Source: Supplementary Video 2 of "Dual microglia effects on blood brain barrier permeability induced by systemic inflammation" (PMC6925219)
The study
The authors use repeated two-photon imaging through a cranial window over the motor cortex of living adult male mice to follow microglia, blood vessels and blood-brain barrier permeability during systemic inflammation, caused in some mice by daily injections of lipopolysaccharide (LPS) into the abdomen.

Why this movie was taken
It is the control for the LPS movie. The mouse received saline injections for 7 days instead of LPS. Microglia express EGFP from the Cx3cr1 promoter (green); blood vessels are red, visualised in this study with fluorescent dextran injected into the bloodstream. It is a single-panel montage of the same field, one image per day, with the day printed at top left, from Day -7 to Day 7. Negative days are the baseline week; injections are taken to start on Day 1, as in the LPS schedule. About 14 of the 20 frames are distinct, so some are repeats. Scale bar 50 µm.

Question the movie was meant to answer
Over two weeks of daily imaging, before and during saline injections, what happens to the position, number and shape of the microglia relative to the vessels?

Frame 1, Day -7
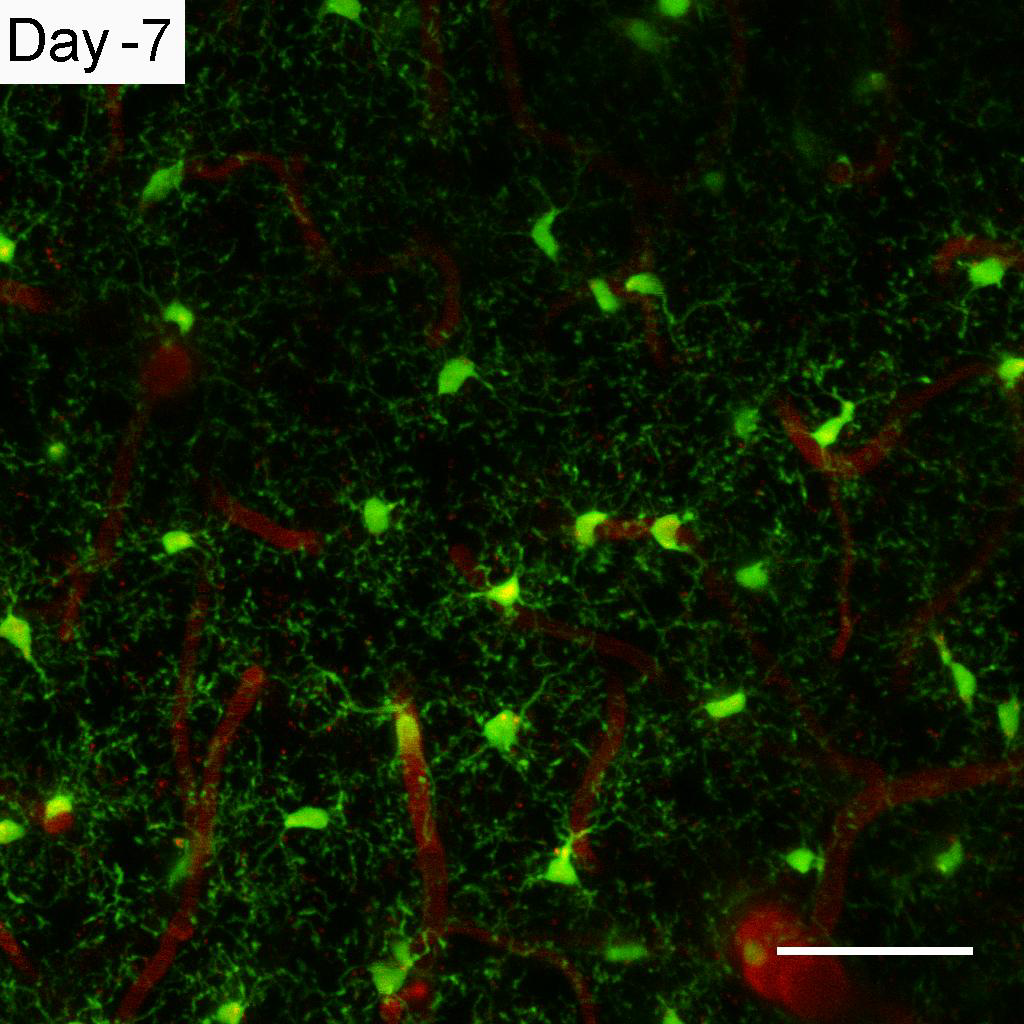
Microglia, the resident macrophages of the brain, tile this patch of motor cortex, each one sampling its own territory with fine processes that in other studies extend and retract within minutes while the cell body mostly stays put. Cx3cr1-driven EGFP fills the cell bodies and arbors, though the same promoter also marks perivascular macrophages, so a cell on a vessel is not certainly a microglia. Dextran fills the plasma, outlining a capillary bed and a few wider vessels. Endothelial tight junctions, supported by pericytes and astrocyte endfeet, normally keep such a tracer inside the lumen.

The experiment asks whether microglia keep their places, numbers and shapes through a baseline week and then a week of saline injections, so that any move toward vessels under LPS can be attributed to inflammation.

At Day -7 the tissue looks homeostatic. Several dozen small cell bodies are spread through the field without clusters, and a dense mesh of thin processes fills the space between them. Some cells already sit against capillaries, including one elongated along a vessel wall, so vessel contact is part of the resting state here, although overlap in depth may exaggerate it. Dextran shows no obvious leak cloud; the scattered specks, some inside microglia, are probably autofluorescent lysosomal material.

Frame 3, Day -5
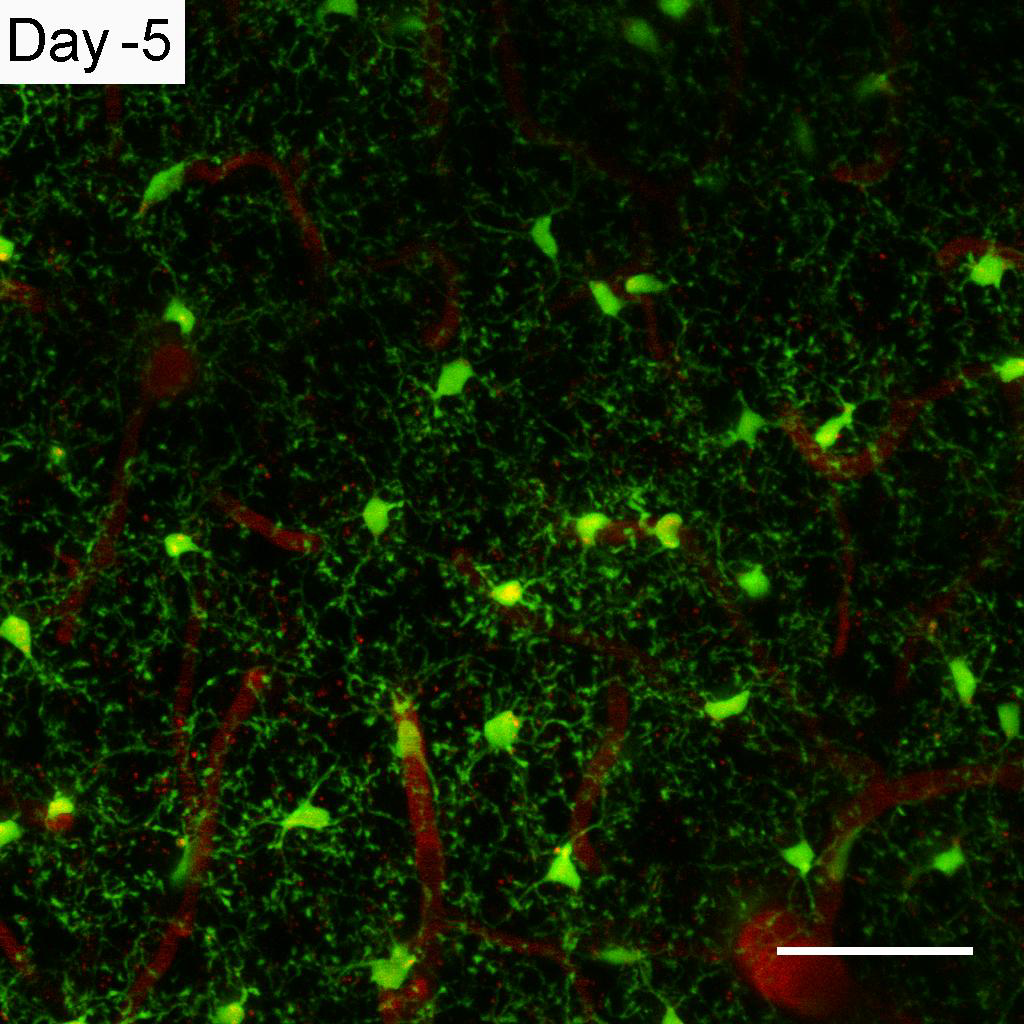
The microglia hold their posts while remodelling their arbors, which is the expected resting state: the soma stays anchored and the processes keep sampling. Over two days nearly every cell body can be matched one to one, including the pair at either end of a short capillary segment and the elongated cell on a vessel wall. The fine mesh around them is redrawn. That elongated cell loses the long branch it extended into the tissue and now ends in a short tuft, and a smooth oval neighbour now shows several thick primary processes. Actin-driven extension and retraction probably underlies this, though a small change in focal depth could reveal or hide branches.

One exception is a faint elongated EGFP-positive body now lying along the branch that joins the large vessel, absent before. It could be a perivascular macrophage or microglia that moved, or one brought into the plane by a depth shift. The dextran still outlines the same vessels, with no obvious leak.

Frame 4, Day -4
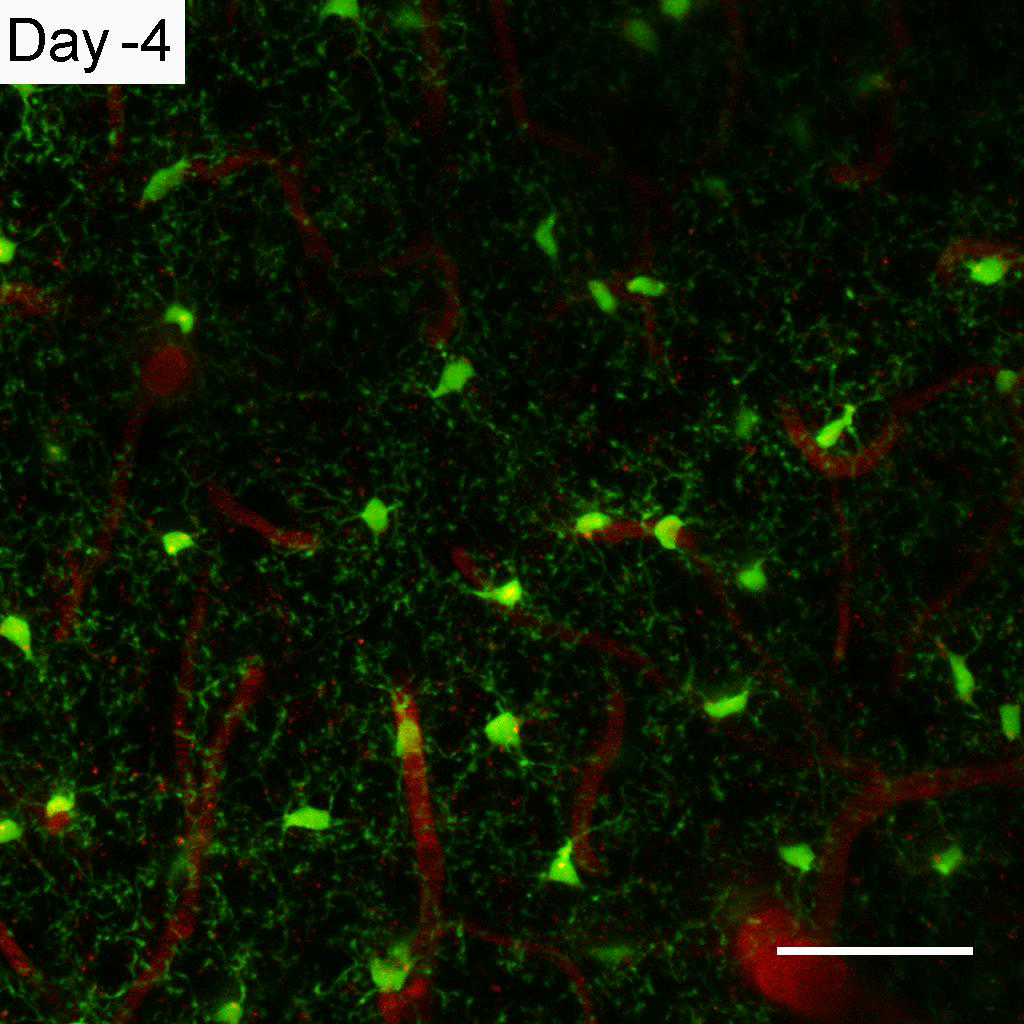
The microglia keep their addresses for another day of baseline. Nearly every soma is still where it was, including the pair flanking the short capillary segment and the elongated cell on the vessel wall, so there is no net drift toward or away from vessels.

The arbors look sparser, and several cells show fewer primary branches, but this is weak evidence of retraction. A few somata also fade and blur while some capillary segments become clearer and others disappear, so the imaging plane has probably shifted slightly in depth. One more convincing local change is in a microglia sitting on a mid-field capillary: its rounded soma becomes wedge-shaped, with a thick process tapering to one side beside the vessel. A similar taper on the same side was present at Day -7 and weak at Day -5, so this anchored cell is probably renewing a main branch rather than polarising to move.

The faint body seen along the large vessel's branch at Day -5 is gone, which makes a depth shift likelier than a newly arrived cell. Dextran still shows no obvious leak.

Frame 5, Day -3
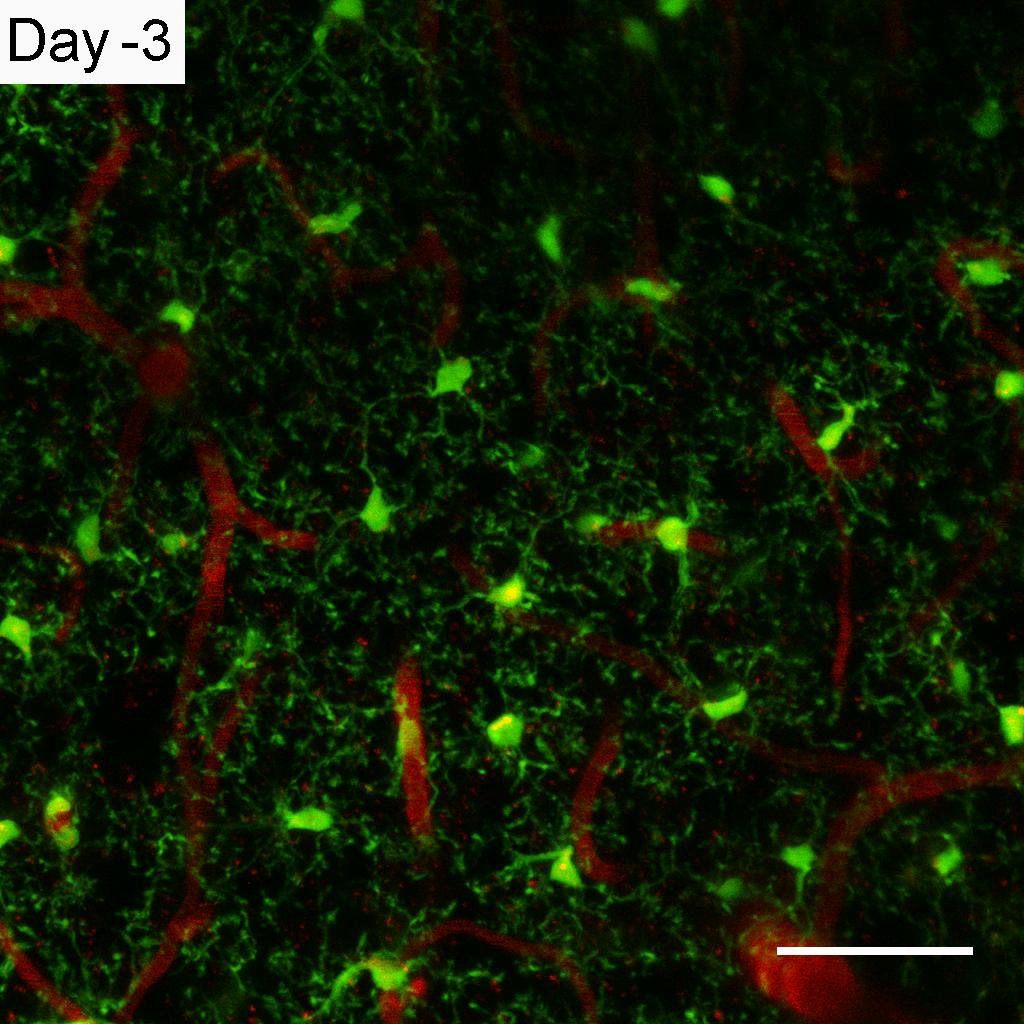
Most microglia stay anchored for another day while their processes are redrawn. The elongated cell on the vessel wall is still in place, and the cell at one end of the short capillary segment now shows thick branches on both sides while its partner dims.

The mesh looks fuller again, so the sparser arbors at Day -4 were probably not lasting retraction. The wedge-shaped cell keeps a blunt shoulder on the same side but has lost the long thick process that tapered from it, so that branch was short-lived or is out of focus.

One soma beside a looping capillary disappears and another appears about 45 µm away along the same vessel. That could be migration, but several other somata also fade or emerge, including a faint one near the large vessel, and vessel segments join up or drop out alongside them. Mature capillaries are unlikely to rebuild this much overnight, so a different depth is the likelier cause, and cell counts from this plane are unreliable. The dextran shows no obvious leak.

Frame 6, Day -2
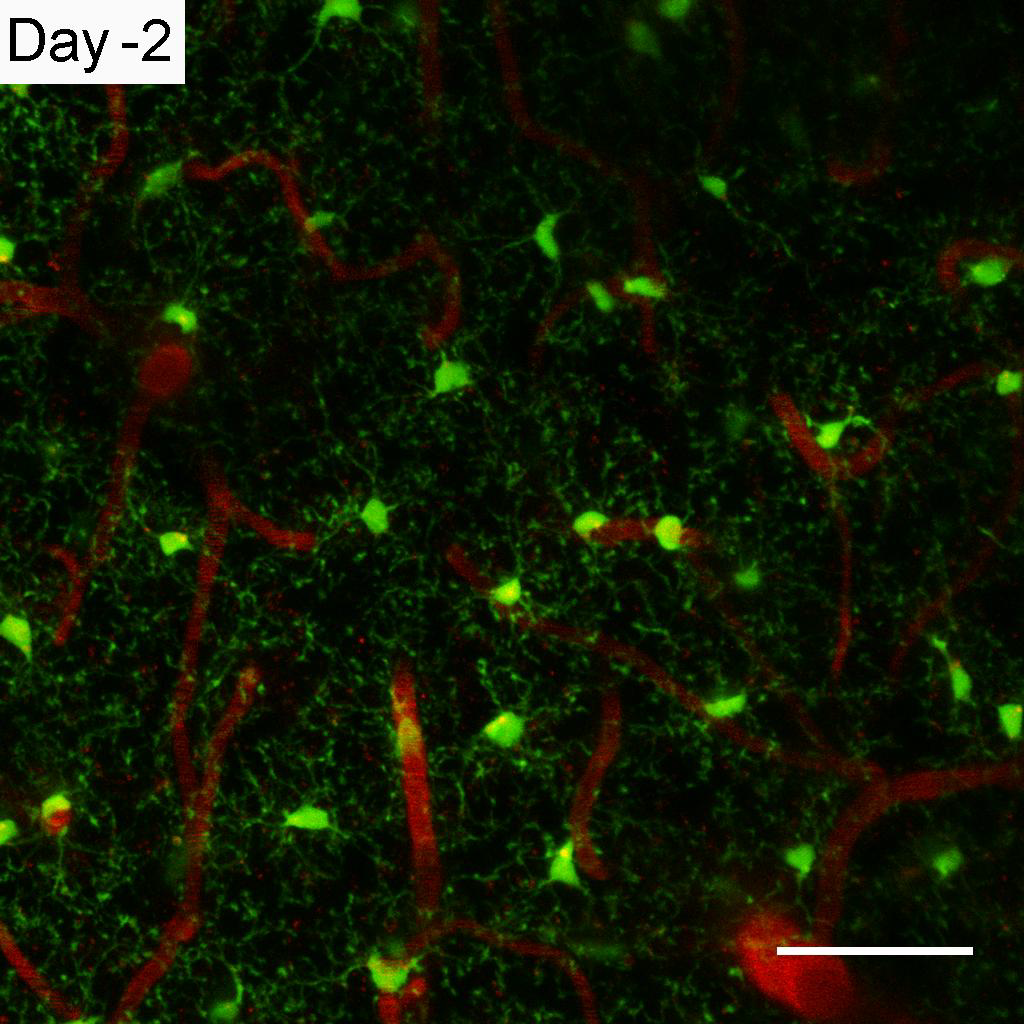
The microglia remain anchored, and this frame weakens the case for migration at Day -3. Both ends of that roughly 45 µm stretch of looping capillary now hold a soma, one newly visible and the other dimmer, which fits two stationary cells seen at slightly different depths. Likewise, the faint body beside the cell at a capillary branch sharpens into a distinct soma, and the dim partner on the short capillary segment brightens. Neighbouring capillaries also become continuous, so focus explains these gains better than recruitment or division.

Process remodelling is more believable in cells that stay sharp. The microglia in a capillary fork changes from an elongated to a compact, angular body, with a curved process toward the adjacent loop. One member of the short-segment pair loses its thick branches, though focus may contribute. The finer mesh still fills the tissue, with no obvious dextran leak, consistent with ongoing surveillance.

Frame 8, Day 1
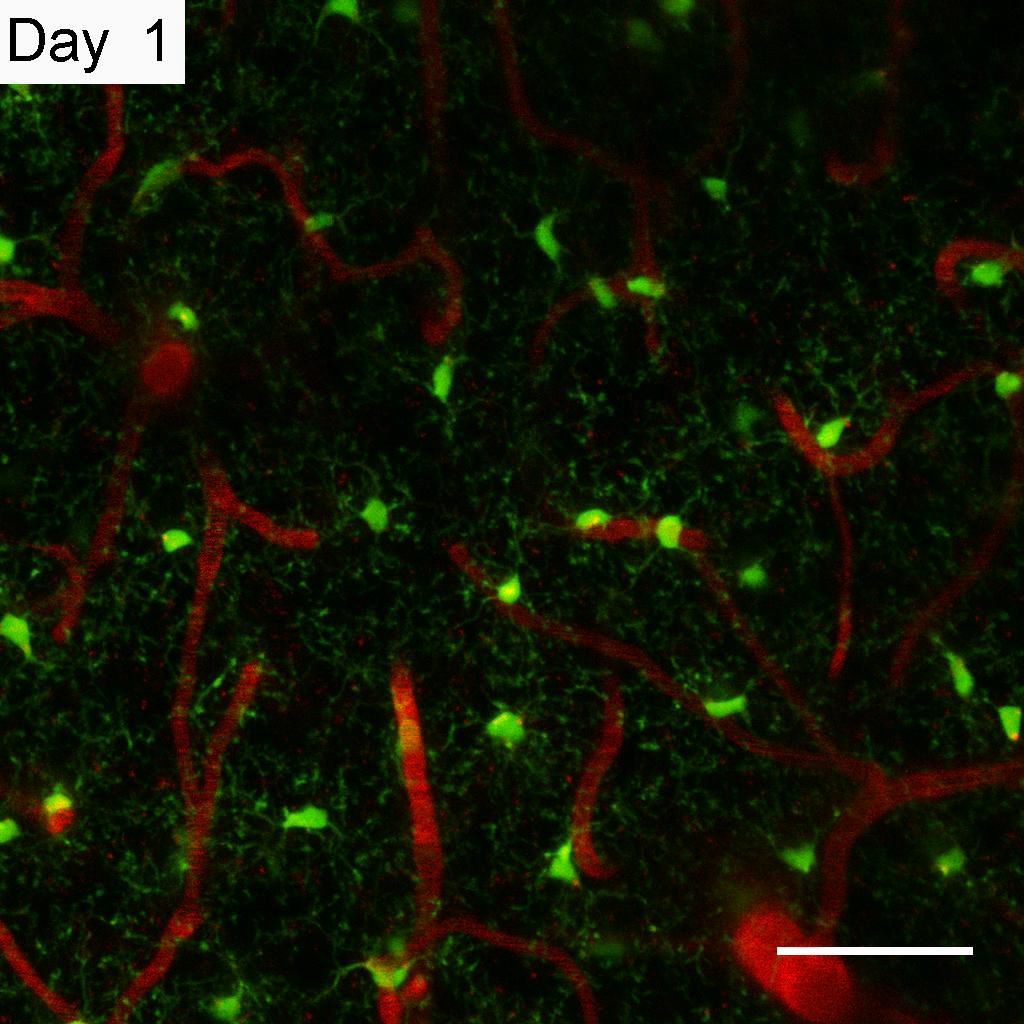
The microglia carry their baseline positions into the first saline day: nearly every soma can still be matched, including the pair on the short capillary segment and the elongated cell on the vessel wall. None has clearly moved onto a vessel, so neither the handling nor any injection already given has visibly recruited cells.

Individual cells still change shape. The microglia just beyond the end of the looping capillary narrows from a broad, angular body to a spindle by Day -1 and stays that way, its profile shrinking by about a third. The vessels keep nearly the same outlines from Day -2 to Day 1, so this is more likely real remodelling than a different slice through the cell, and it begins before the injection week. The cell in the capillary fork loses its curved process and becomes a smooth oval.

The fine mesh is dimmer at Day 1 almost everywhere while the somata stay bright. Because the vessels hold almost the same profiles, a depth shift explains this poorly. Weaker detection of thin processes remains likelier than a simultaneous retraction by every cell, but one frame cannot decide. Dextran remains confined to the vessels, with no obvious new leak.

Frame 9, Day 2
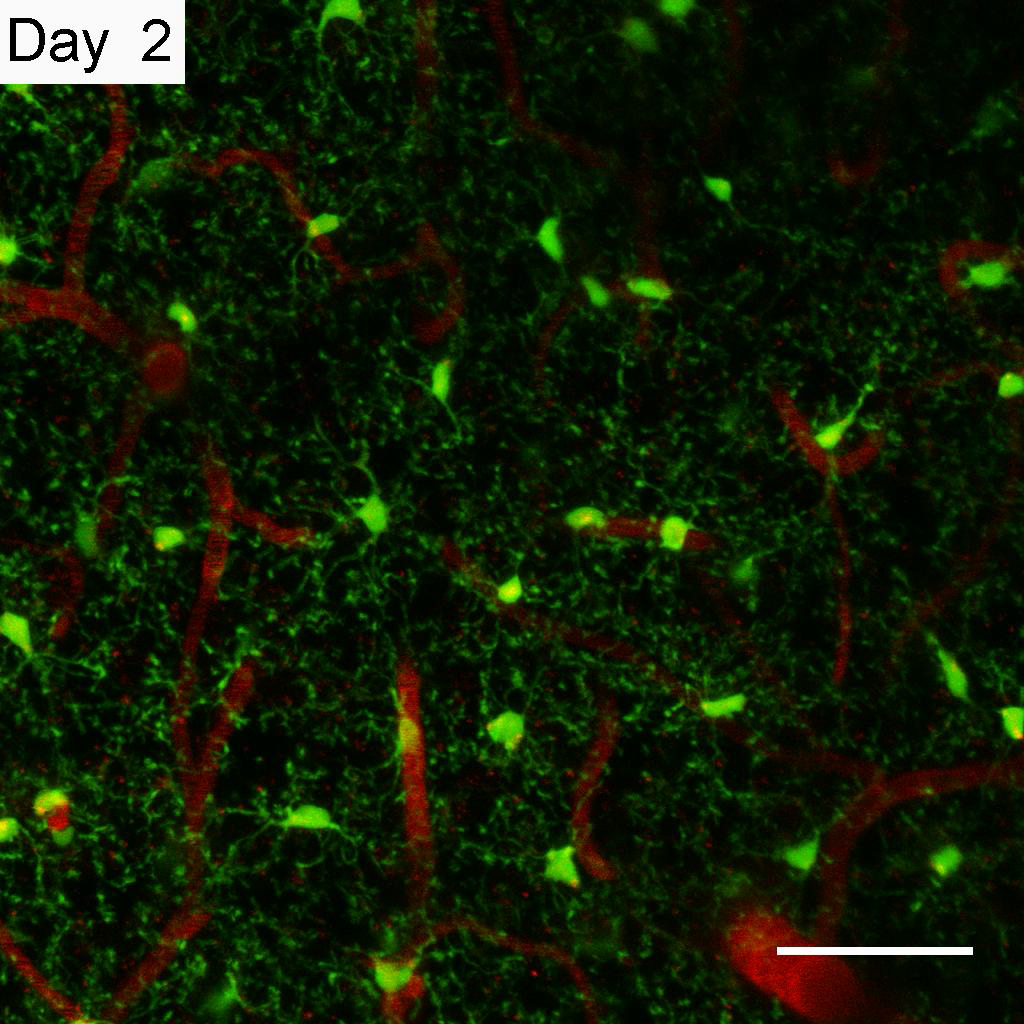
The microglia hold their positions through another saline day, and their arbors are readily visible again. Nearly every soma matches Day 1, with no net move onto vessels. The mesh brightens across the whole field, which supports reading its dimness at Day 1 as poor detection rather than retraction. A coordinated regrowth is therefore not needed to explain it.

The clearest single-cell change is in the capillary fork, where the oval microglia becomes a spindle with a thick process reaching about 20 µm into the tissue, probably ordinary branch remodelling around an anchored soma. The cell on the straight capillary now shows fine processes along the vessel wall, but its soma was already there, so this is resting contact, not recruitment.

Faint somata appear beside two vessels at one side of the field while others fade, which fits a small depth shift better than arrival. Several capillaries carry weaker dextran signal, probably from focus or tracer level rather than vessel loss, and no leak is obvious.

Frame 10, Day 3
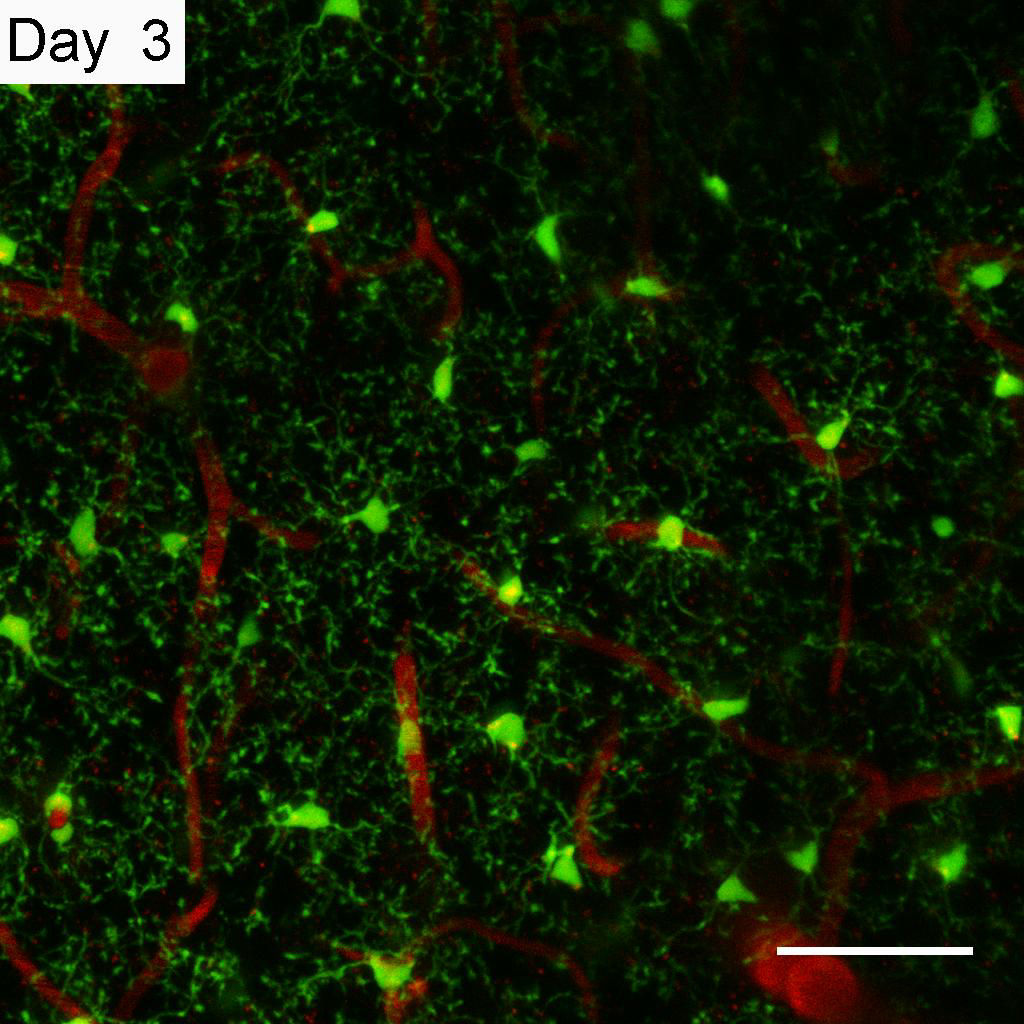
The microglia stay anchored through a third saline day, with most somata still matched and no general shift toward vessels. Several cells appear, including one beside the large vessel and one where a capillary branch has faded. Others dim, including one partner of the short-segment pair and a spindle-shaped microglia whose thick process has been pointing at the end of a faint capillary. Because gains and losses occur together, and the large vessel now shows a different profile, a slightly different depth explains most of them better than recruitment or death. The soma by the large vessel was already faintly visible in the same place at Day -3, so it is probably a resident coming into focus, not an arrival.

The capillary-fork microglia is compact again, without its roughly 20 µm process, while its soma stays in the fork. That long branch was therefore probably a transient extension, or has left the focal plane, rather than a first step in migration.

The fine mesh remains full, and no dextran leak is obvious, so saline has produced no clear reactive change.

